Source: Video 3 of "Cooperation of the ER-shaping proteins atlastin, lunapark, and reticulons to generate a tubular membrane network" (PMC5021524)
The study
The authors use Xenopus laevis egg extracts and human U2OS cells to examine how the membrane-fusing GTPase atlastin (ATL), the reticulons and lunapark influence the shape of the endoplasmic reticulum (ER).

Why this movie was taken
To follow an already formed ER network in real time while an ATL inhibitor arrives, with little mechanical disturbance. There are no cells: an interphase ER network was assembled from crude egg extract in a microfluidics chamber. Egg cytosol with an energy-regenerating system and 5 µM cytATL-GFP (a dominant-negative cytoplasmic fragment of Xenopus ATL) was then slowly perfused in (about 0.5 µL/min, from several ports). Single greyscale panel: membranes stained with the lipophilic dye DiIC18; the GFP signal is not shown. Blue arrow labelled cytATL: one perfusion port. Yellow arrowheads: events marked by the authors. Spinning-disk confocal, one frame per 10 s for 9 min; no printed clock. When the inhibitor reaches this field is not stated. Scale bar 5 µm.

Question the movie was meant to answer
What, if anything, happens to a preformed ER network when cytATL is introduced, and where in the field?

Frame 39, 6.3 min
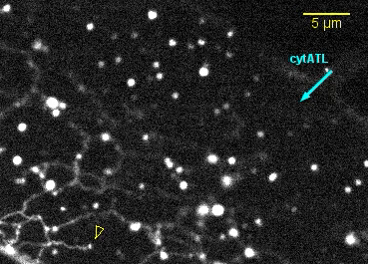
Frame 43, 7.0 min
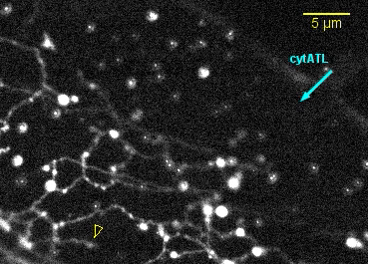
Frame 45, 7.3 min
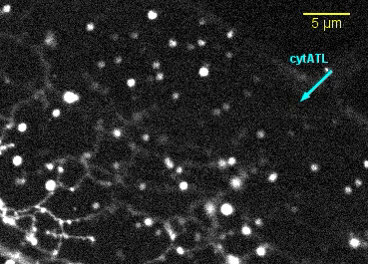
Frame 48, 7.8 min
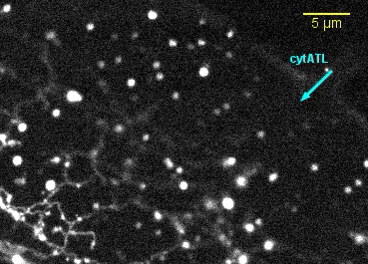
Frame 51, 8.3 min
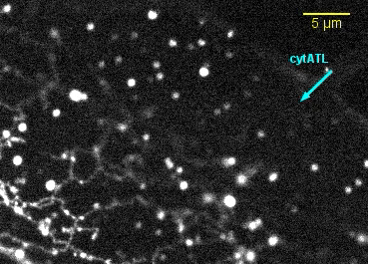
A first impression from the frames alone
The network stops sliding as one piece and compacts along its direction of travel. Seen: the span between the two bodies stays near 9 µm from about 5.2 to 6.3 min. It then falls to roughly 8.6 µm at 7.0 min and 7.4 µm at 9.0 min (my estimates from the sheets), because the port-side node slows while the deeper body keeps coming. The notes treat the movement as sliding. Inference: the front may now be held by drag or adhesion, since that node stays bright in the glass-plane frame at 6.8 min, while the rear is still pushed or pulled. Alternatively, the extract gel is contracting. Compaction would slacken tubules and change which junctions bear load.

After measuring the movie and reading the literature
Uneven local movement, plus weak late network squeeze
The two bright bodies do come closer as the first reader said, but mainly because a slowing node and a faster body behind it move unevenly in a loose network; the field as a whole shows only a small late squeeze, mostly in another direction and without a control.

Nothing here tests a cause: there is one field, with no buffer perfusion, no cytoskeletal label and no z-stack.

As cytATL is perfused, the remaining ER network drifts to the right. The first reader saw the span between a double-bodied node and a deeper body shorten after 6.3 min, and read it as the network compacting along its travel.

The shortening is real: 9.3-9.8 µm in frames 32-39, 8.9 at frame 43, 8.0 at 48, 7.6 at 55. Glass debris moves by under 1 px, and distances between stationary bodies change by at most about 0.14 µm.

One span does not show that a network compacts. When shortening starts (frames 39-43), the field has no strain along travel (+0.008 [-0.011, 0.030], 33 tracks), and 93 of 197 spans along travel shorten, as chance would give. The front body lags its surroundings by 0.39 µm; from frame 43 to 48 the deeper body also runs 0.56 µm ahead. In frames 43-54, spans from other tracks to the front body shorten in 22 of 23 cases, but to another forward body in only 1 of 22. So the two ends move unevenly. This is ordinary in this network: the node is only the 5th most lagging of 29 tracks, and 7 of 29 lag by more than 0.3 µm. The network was not rigid before, either: residuals are about a third or more of the movement.

A modest field compression does appear late: -7.6% along travel in frames 43-54 (23 tracks), with 36 of 42 spans shortening, and 51 of 55 in the constant-focus frames 48-54. Dropping any one track leaves -6.3 to -8.6%, but some subsets show almost none. It is mostly vertical in the image, whereas the reader's pair is nearly horizontal. Window by window it predicts at most 1.3% shortening of that pair; over frames 39-54 in one step it predicts 6.1% of 16.9%. The general statement is thus partly right, and the span offered for it mostly shows something else.

Glass adhesion is possible, since only the front body is sharp in the glass-plane frame 42, but the height proxy does not predict slowing (27 tracks, rho 0.11). Gel contraction, fading perfusion or chamber geometry could each give the late compression.

Figure 3 ends at 220 s; Figure 2 and its supplement are static; the passages read describe detachment and crumbling only. Gel-like, non-rigid ER movement in egg extract with a slower leading edge is published (PMC7759381). What is left as new is one uncontrolled field during cytATL perfusion, so I score it low.

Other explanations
(a) Field-wide contraction of the extract gel as the main cause of the pair's shortening (20%). For: the late compression above; over frames 39-54, 32 of 33 spans along travel shorten, and the field fit accounts for about a third of the pair's change. Against: no field strain when shortening starts; the pair lies near-horizontal and the compression is mostly vertical. Fading perfusion or the chamber edge would fit the late compression equally well. (b) Front held by adhesion or drag at the glass (15%). For: only the front body of the pair is sharp in glass-plane frame 42. Against: another slow front body (track 20) scores low for glass plane (0.45), and the proxy does not predict late displacement over 27 tracks (rho 0.11, p=0.60; weak proxy). (c) Tilt, focus or identity error (5%). Against: both bodies are continuous by eye, shortening begins before frame 42 and goes on in the constant-focus frames 46-54. Tilt is not measured. (d) A body sliding along or leaving its tubule: not excluded, counted inside the local reading. The rear half of the node leaves the front half after frame 51, but is blurred and its identity uncertain.

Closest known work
Nearest: PMC7759381 (opened in passages; Pelletier 2020). In interphase Xenopus egg extract, DiI-labelled ER, microtubules and F-actin move together, the leading edge of each aster about 20% slower, and the aster 'deforms as a gel, locally compressing or stretching'; single ER parts also jump. Same: extract, dye, non-rigid ER movement with a slower front. Differs: no perfusion, no ATL inhibition, known asters, larger fields. Left as new: only that it is seen in one field during cytATL perfusion. PMC4764591 (opened in passages; its text is Foster 2015): stabilised microtubule networks in Xenopus oocyte extract contract spontaneously at millimetre scale, proposed to be by dynein; no ER. PMC5021524 (opened): the source. PMC7173961 (not opened, abstract opening only): contracting actomyosin in egg-extract droplets.

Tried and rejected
Could not be run: buffer control, cytoskeletal label, z-stack, strain against junction loss (late tubules are out of focus). Came out against my first reading: the node's lag is within the spread of the other tracks; the deeper body's own burst contributes; over frames 39-54 the field fit explains about a third. Came out against the field compression: it is weaker or absent in some subsets (43-48, left half: +0.001, n=21; 46-54, right half: -0.008, n=9), its interval includes zero in frames 43-48, and spans to track 105 do not shorten. Unmatched velocity-gradient fits gave wide intervals and mixed signs, including some perpendicular compression in frames 15-22 and 20-25, before the window. Seeded tracks that swapped bodies were dropped: 'nodeRear' after frame 42, several before frame 28. Injected strain of -0.14 was returned, which tests the fit and not the tracking. Tracks share bodies across spans, so span counts are not independent.

